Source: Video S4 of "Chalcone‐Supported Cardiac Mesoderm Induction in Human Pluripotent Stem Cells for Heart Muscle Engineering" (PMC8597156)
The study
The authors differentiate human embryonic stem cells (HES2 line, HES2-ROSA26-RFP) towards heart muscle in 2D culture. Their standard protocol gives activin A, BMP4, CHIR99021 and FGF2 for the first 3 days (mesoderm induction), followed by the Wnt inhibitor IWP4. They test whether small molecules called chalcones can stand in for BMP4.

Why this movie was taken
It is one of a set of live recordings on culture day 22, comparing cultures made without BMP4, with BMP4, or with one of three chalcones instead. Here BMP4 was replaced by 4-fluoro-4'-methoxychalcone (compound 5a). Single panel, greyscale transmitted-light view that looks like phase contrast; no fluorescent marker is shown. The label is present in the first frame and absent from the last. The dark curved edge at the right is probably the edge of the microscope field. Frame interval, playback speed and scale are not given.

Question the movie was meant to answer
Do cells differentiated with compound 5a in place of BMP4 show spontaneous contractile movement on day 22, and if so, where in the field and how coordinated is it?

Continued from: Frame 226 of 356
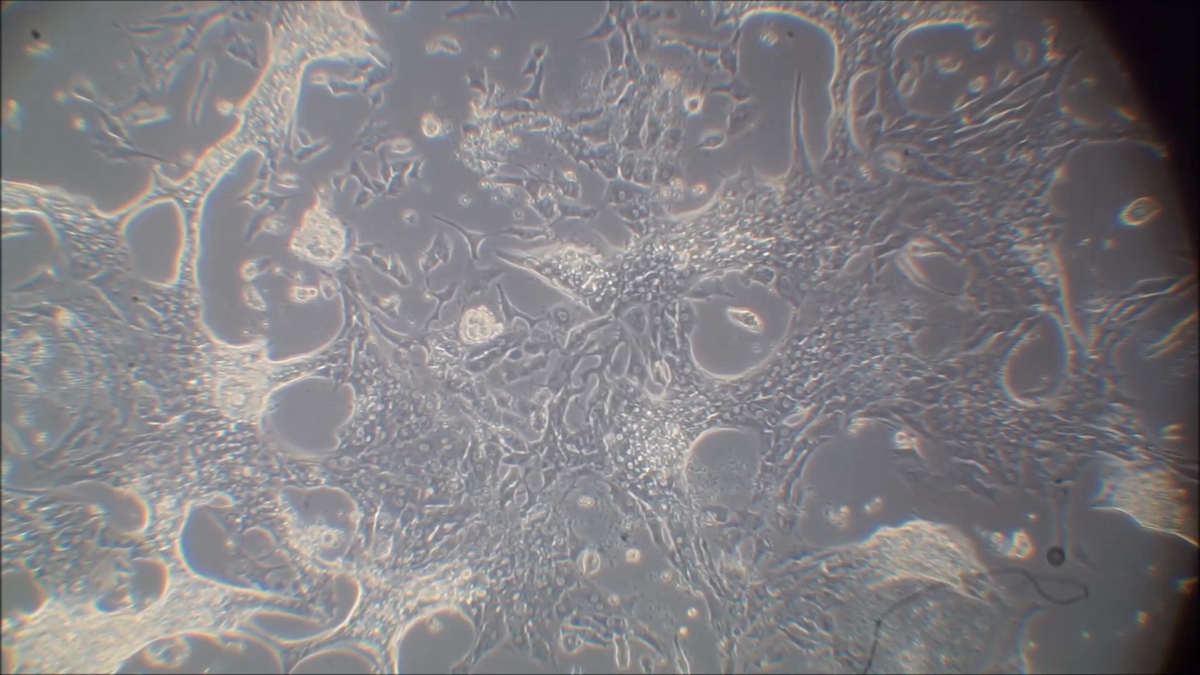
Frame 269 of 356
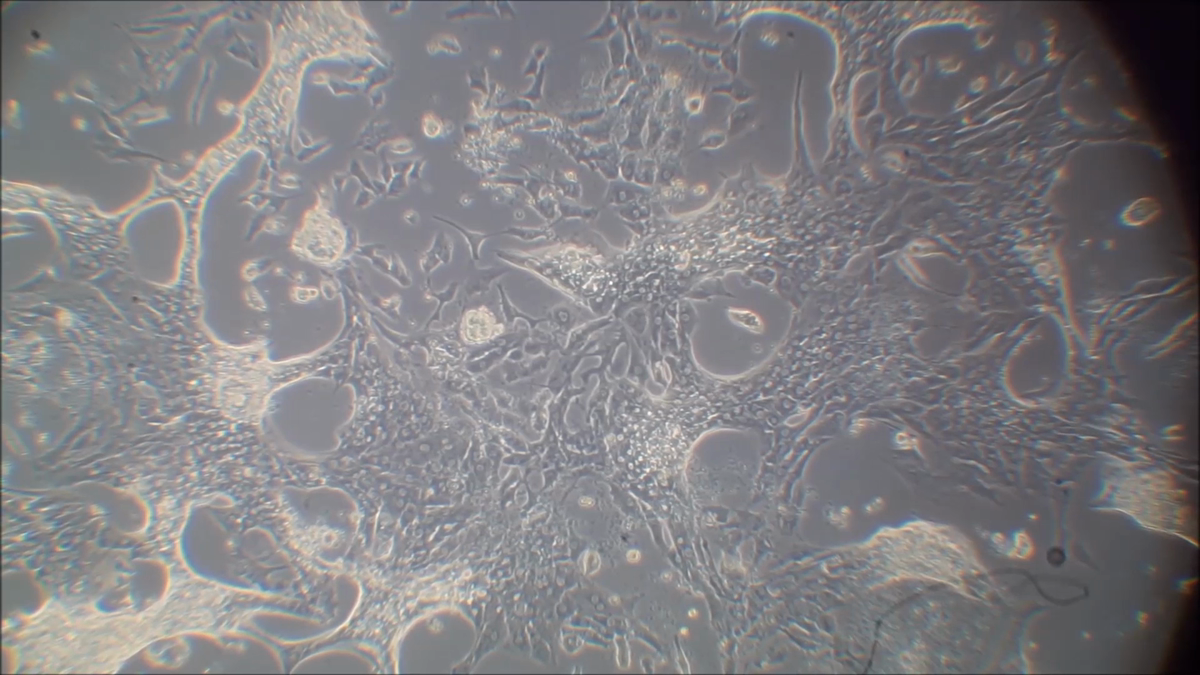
The culture is in a pause between beats. The gap margin beside the junction, the lower-left sheet, the central band and mound, and the right-hand strands all hold their relaxed positions, so the network keeps a steady balance of resting tension without measurable remodelling. The lower-left cord has only a trace of recoil left.

In spontaneously beating cardiomyocytes this is the phase in which calcium is low, cross-bridges are detached and the pacemaking cells drift slowly back toward threshold. The rest between the first two beats was already over by this stage of the cycle, so the next beat is late. Slow or unstable pacemaking is one explanation; an impulse that arose but failed to leave its source would look the same in these frames.

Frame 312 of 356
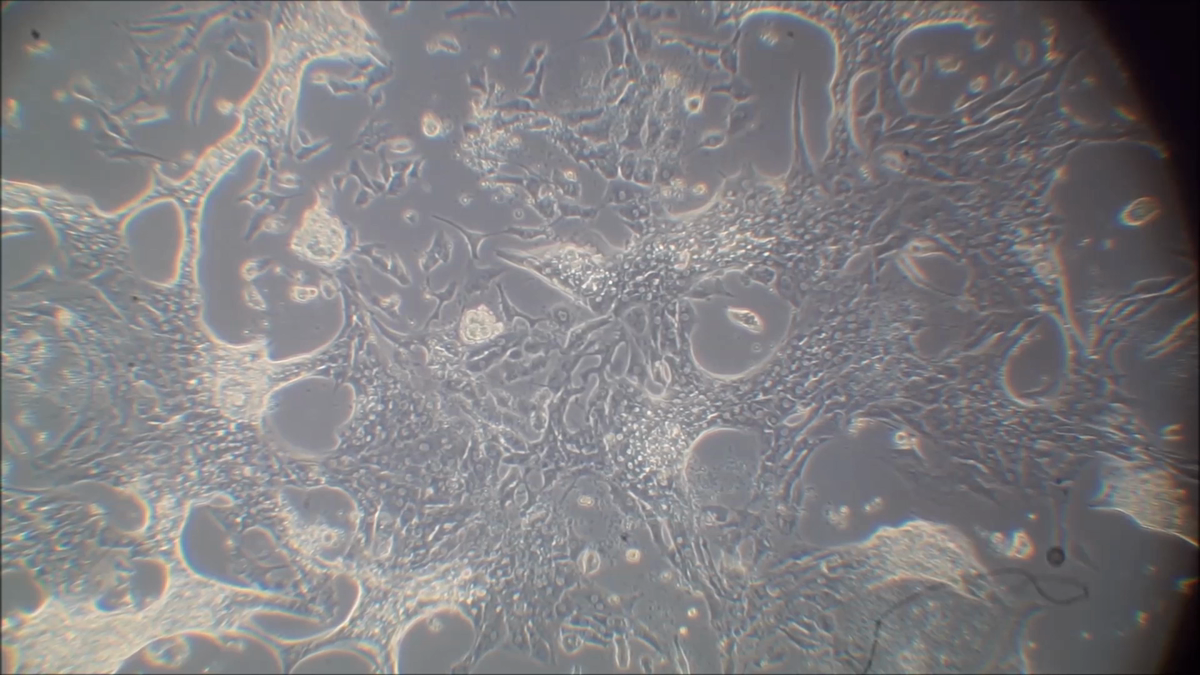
The long pause continues and the culture remains fully relaxed. The left-hand junction and its gap margin, the lower-left sheet and cord, the central band and mound, and the right-hand strands all keep their resting positions, and unattached cells move no differently from the tissue.

This rest is already well over twice as long as the one between the first two beats. The pacemaking is therefore irregular, and no site beats on its own in the meantime. That matters biologically: if each contractile cluster had an independent fast pacemaker, some would have fired during so long a pause. Their shared silence fits clusters that mostly wait for a common trigger arriving through the network. Resting actomyosin tension and adhesions are enough to hold the margins steady.

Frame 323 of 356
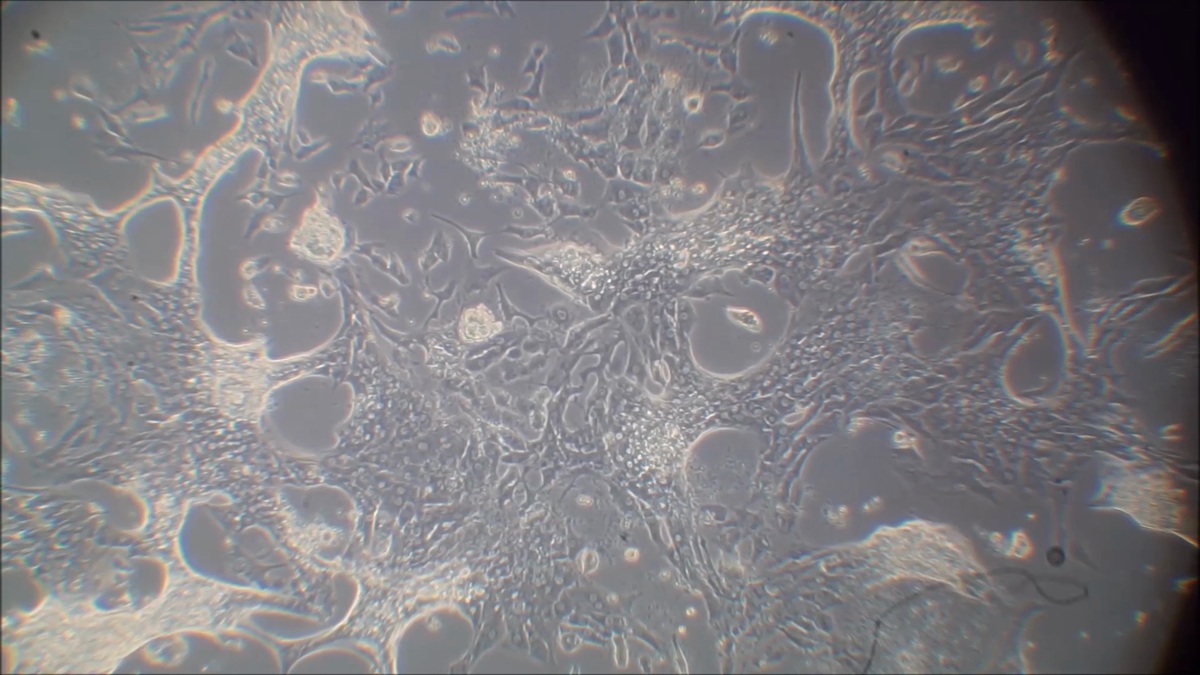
The third beat starts after the long pause, and again on the right. The upper right-hand strands begin to shorten near frame 314, the bright central band follows within a few frames, and the central mound starts near frame 321. By the end the right-hand strands are at about 70 to 85% of full shortening, the band at about 75% and the mound at about half. The cord along the lower edge is barely starting, and the left-hand junction and the lower-left sheet are still at rest, so the wave has not yet reached the left side.

The same right-to-centre order for a third time supports one leading site on the right or outside the field. This start comes 157 frames after the previous one, against 96 between the first two, so the trigger is irregular even though the path is stable. The field drifts slightly too, which explains any apparent shift of the left-hand gaps toward the junction.

The lower-right mound, which missed the previous beat, begins to shorten slightly. A long recovery would restore its excitability.

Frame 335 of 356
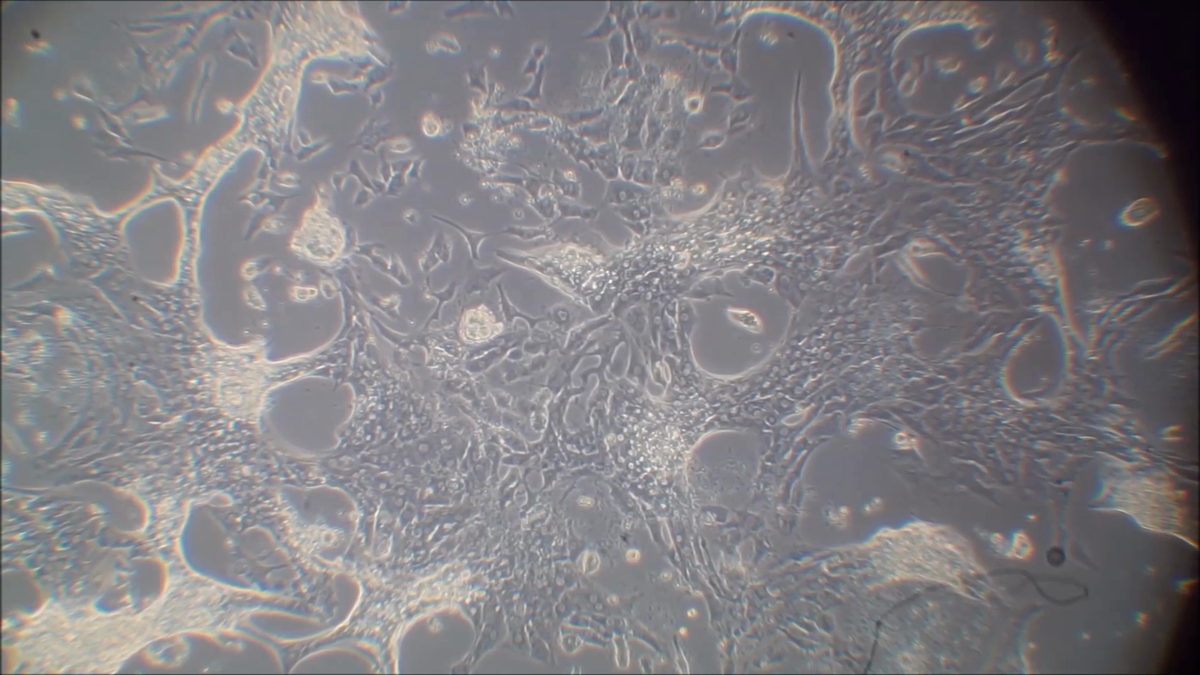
The third beat sweeps into the left side and recruits the whole network. The lower-right mound and the cord along the lower edge reach half shortening near frames 325 and 326, the left-hand junction near 328 and the lower-left sheet near 331, with the thick lower-left cord shortening alongside. By the end the right-hand strands, central band, central mound and left-hand sites are all contracted together, and the gap margin is drawn outward toward the junction.

The sequence and the crossing delay, about 12 frames from the right-hand strands to the junction, repeat those of the earlier beats. Constant delays are expected of excitation conducted through coupled cells and not of clusters firing by chance.

The lower-right mound contracts this time. Its failure in the previous beat, which came soon after its own long contraction, and its success now after a long pause fit rate-dependent block at that site, although three beats are too few to prove it. In engineered human cardiomyocyte sheets, abrupt widening of the tissue gives 2:1 block at fast pacing, and added fibroblasts make conduction fail at lower rates (PMC6610482).

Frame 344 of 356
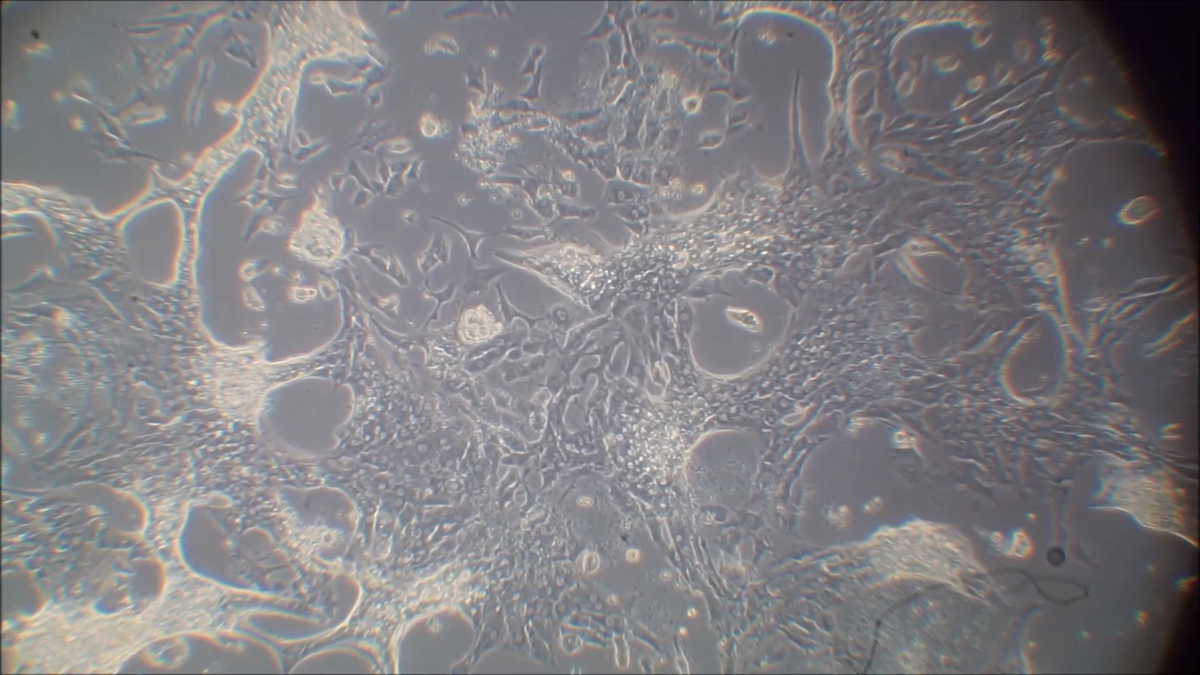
The network holds its third contraction. The left-hand junction, lower-left sheet, lower cords, central band, central mound and right-hand strands all stay close to full shortening, and the lower-right mound, which joined late, also remains contracted. The gap margin beside the junction sits steadily outward, where the second half of the upstroke left it; there is no separate pull at the end. The lower-left sheet still tightens a little, as expected for the last site to be reached.

This plateau, with all parts shortened at once, is the most synchronous phase of the beat. The delay across the network is short compared with the time each site stays contracted, so the clusters overlap for much of the beat even though they start in sequence. In cardiomyocytes, raised calcium and attached cross-bridges would sustain the shortening through such a phase. The whole field also slides while this happens, which is dish or camera movement added to the beat.

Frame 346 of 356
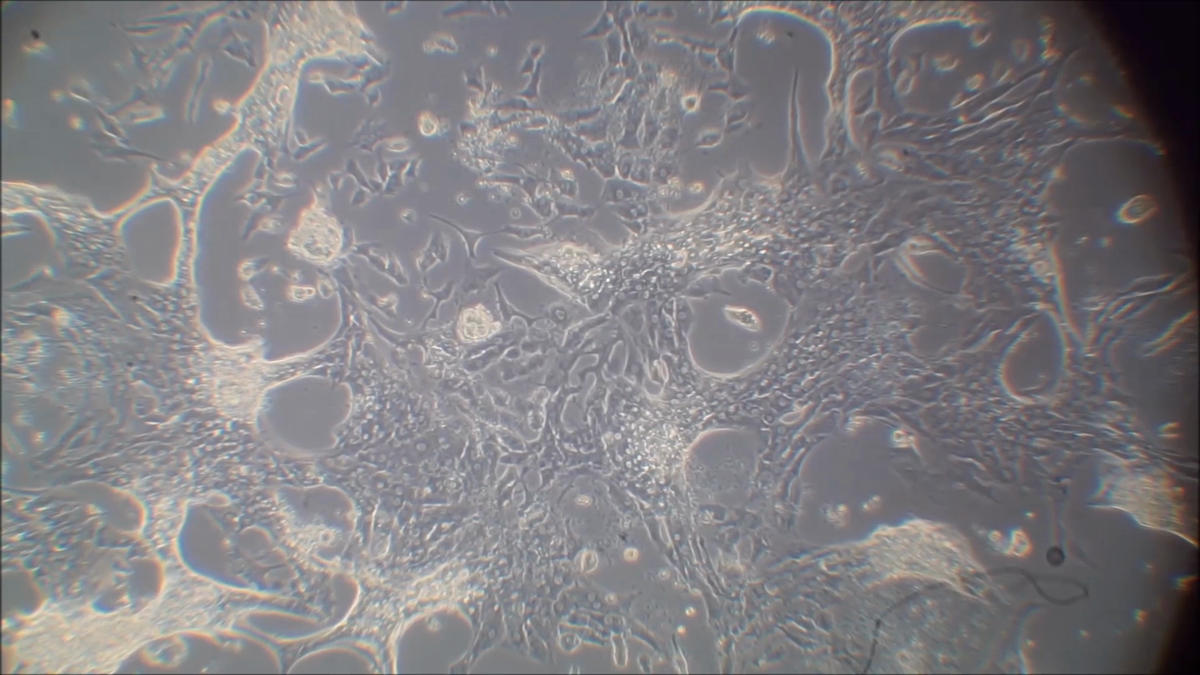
The tissue stays contracted while the dish or camera jolts. The left-hand junction, lower-left sheet, central band and mound, right-hand strands and lower-right mound all keep the shortened positions they held at the end of the last interval, so the beat is still at its plateau. The abrupt step at the end of the interval carries the whole field the same way, including cells with no visible attachment to the cords and the right-hand tissue. Muscle shortening would draw cells in toward local centres and leave unattached cells behind, so this step says nothing about contraction.

No relaxation has begun yet. In earlier beats the central mound was the first to let go, and it is still fully shortened here.

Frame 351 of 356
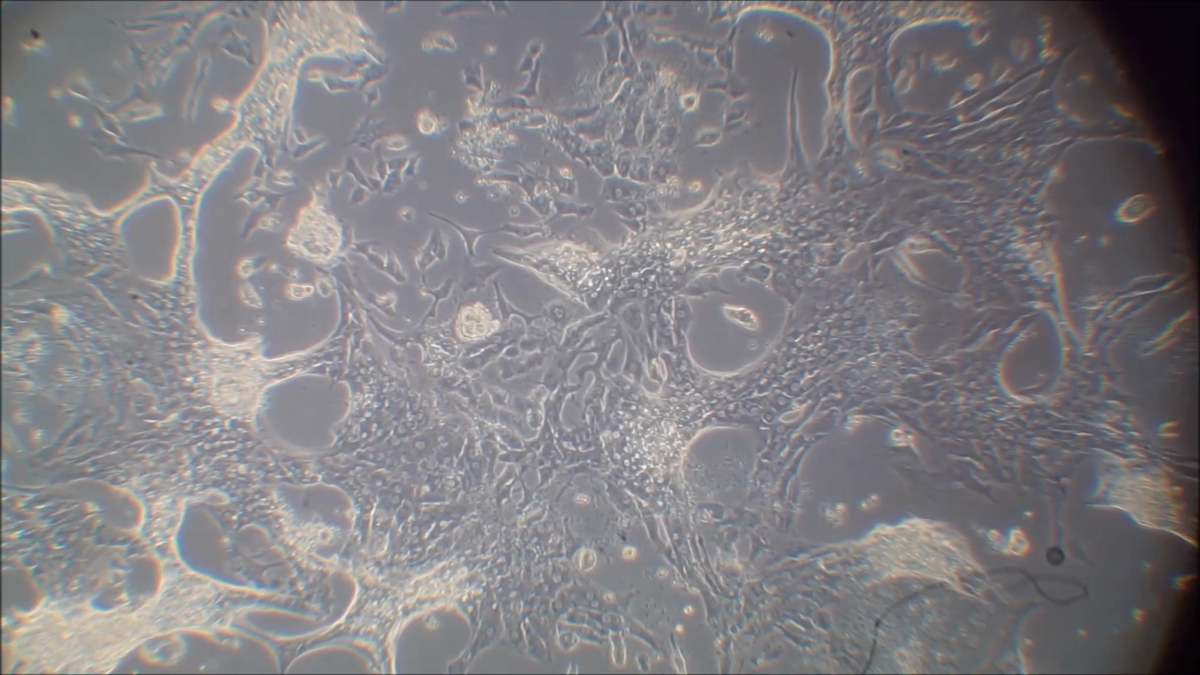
Relaxation of the third beat begins in the central mound, which has given up about a third of its shortening by the end. The right-hand strand at mid-height has lost about a fifth, while the left-hand junction has only just started and the central band, lower-left sheet and lower-right mound still hold. The mound was first to let go in the earlier beats too, so early relaxation looks like a property of its cells, such as a shorter action potential or faster calcium removal, or of a stiffer surrounding that recoils sooner.

The small step at the end of the interval, which seems to move the left-hand tissue toward the cord along the long gap, is again the whole field shifting. Loose cells within the gap and the right-hand tissue move with it, so it is dish or camera movement and not a pull from the left-hand cords.

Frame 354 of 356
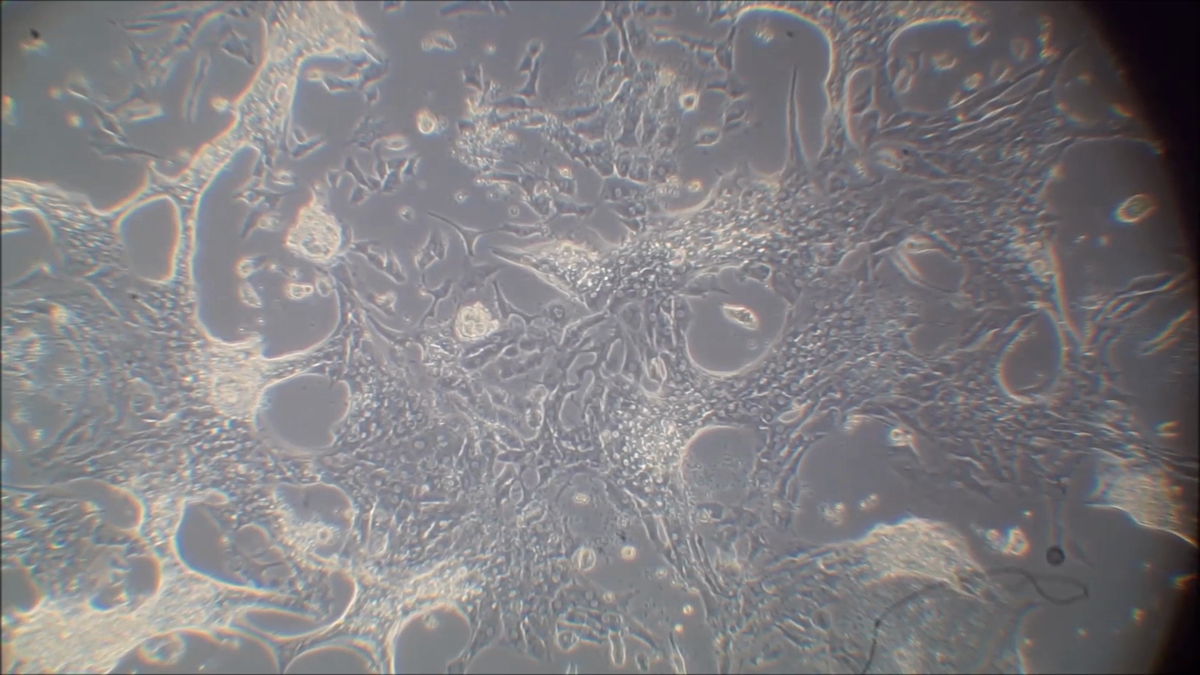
The third beat is relaxing in the centre while other parts still hold. The central mound continues to release and now keeps less than half of its shortening, and the right-hand strand at mid-height is following. The left-hand junction has let go slightly. The bright central band, the lower-left sheet, the cord along the lower edge and the lower-right mound remain close to full contraction.

This staggered release repeats the order of the earlier beats, with the mound early and the central band and lower-left sheet late. Sites that lie next to each other, such as the mound and the band, therefore differ more in how long they contract than in when they start. Local differences in action potential, calcium reuptake or mechanical load could each cause that, and the frames do not separate them. The recording stops before the left side and the lower-right mound return to rest.

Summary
This day-22 culture, made with compound 5a in place of BMP4, forms a network of cords, mounds and sheets that beats three times. Once whole-field movement is set aside, each beat starts in the right-hand strands (half shortened near frames 63, 159 and 316), passes to the bright central band and the central mound, and reaches the lower cord, left-hand junction and lower-left sheet about 12 to 15 frames after the right. Sites stay contracted for about 30 to 40 frames and then recoil to where they began; the third beat is still relaxing when the recording ends. Movements are small: the gap margin beside the junction shifts by about 2% of the gap's width. Between beats, most notably from about frame 226 to 312, the tissue rests. The lower-right mound contracts in the first beat for about 60 frames, misses the second and joins the third. The slide of the whole field near frames 344 to 354 is dish or camera movement added to the third beat. Without a time scale, no beating rate can be given.

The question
Yes. The culture contracts spontaneously at many separate sites: the left-hand junction, lower-left sheet and cord, the cord along the lower edge, the central band and mound, the right-hand strands and the lower-right mound. Tissue between them is mostly still or towed. Coordination is good but incomplete: the right-to-left order recurs in all three beats, and nearly all sites are shortened together at the peak, yet the lower-right mound drops one beat. Rhythm is irregular, with 96 and then 157 frames between beats. In the companion recordings, cultures with BMP4, compound 1 and compound 6a beat about every 58, 51 and 79 frames, more regularly, though equal playback speed is not stated. The culture without BMP4 holds only sparse cells and shows no repeated contraction.

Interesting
First, the constant order and delay suggest one leading site, on the right or outside the field, driving the rest by cell-to-cell conduction; I am fairly sure. Voltage or calcium mapping of a wider field should show the wave, and blocking gap junctions should break the order.

Second, the lower-right mound's missed beat followed its unusually long contraction by little, and it responded after a long pause. Rate-dependent block is my favoured reading, at moderate confidence, since only one failure was recorded. In patterned human cardiomyocyte sheets, abrupt widening of the tissue gives 2:1 block at fast pacing, and fibroblasts worsen conduction (PMC6610482). Pacing at stepped intervals, with action potentials recorded in the mound, would test it.

Third, neighbouring sites differ in how long they contract: the central mound releases early and the central band late, in every beat for which release is seen. Action-potential length, calcium reuptake or mechanical load could be responsible; I have low confidence in any one. Paired voltage and calcium imaging, then troponin T and fibroblast-marker staining of the same field, would separate them. Staining is also needed to confirm that the beating cells are cardiomyocytes, which these frames imply but do not show.

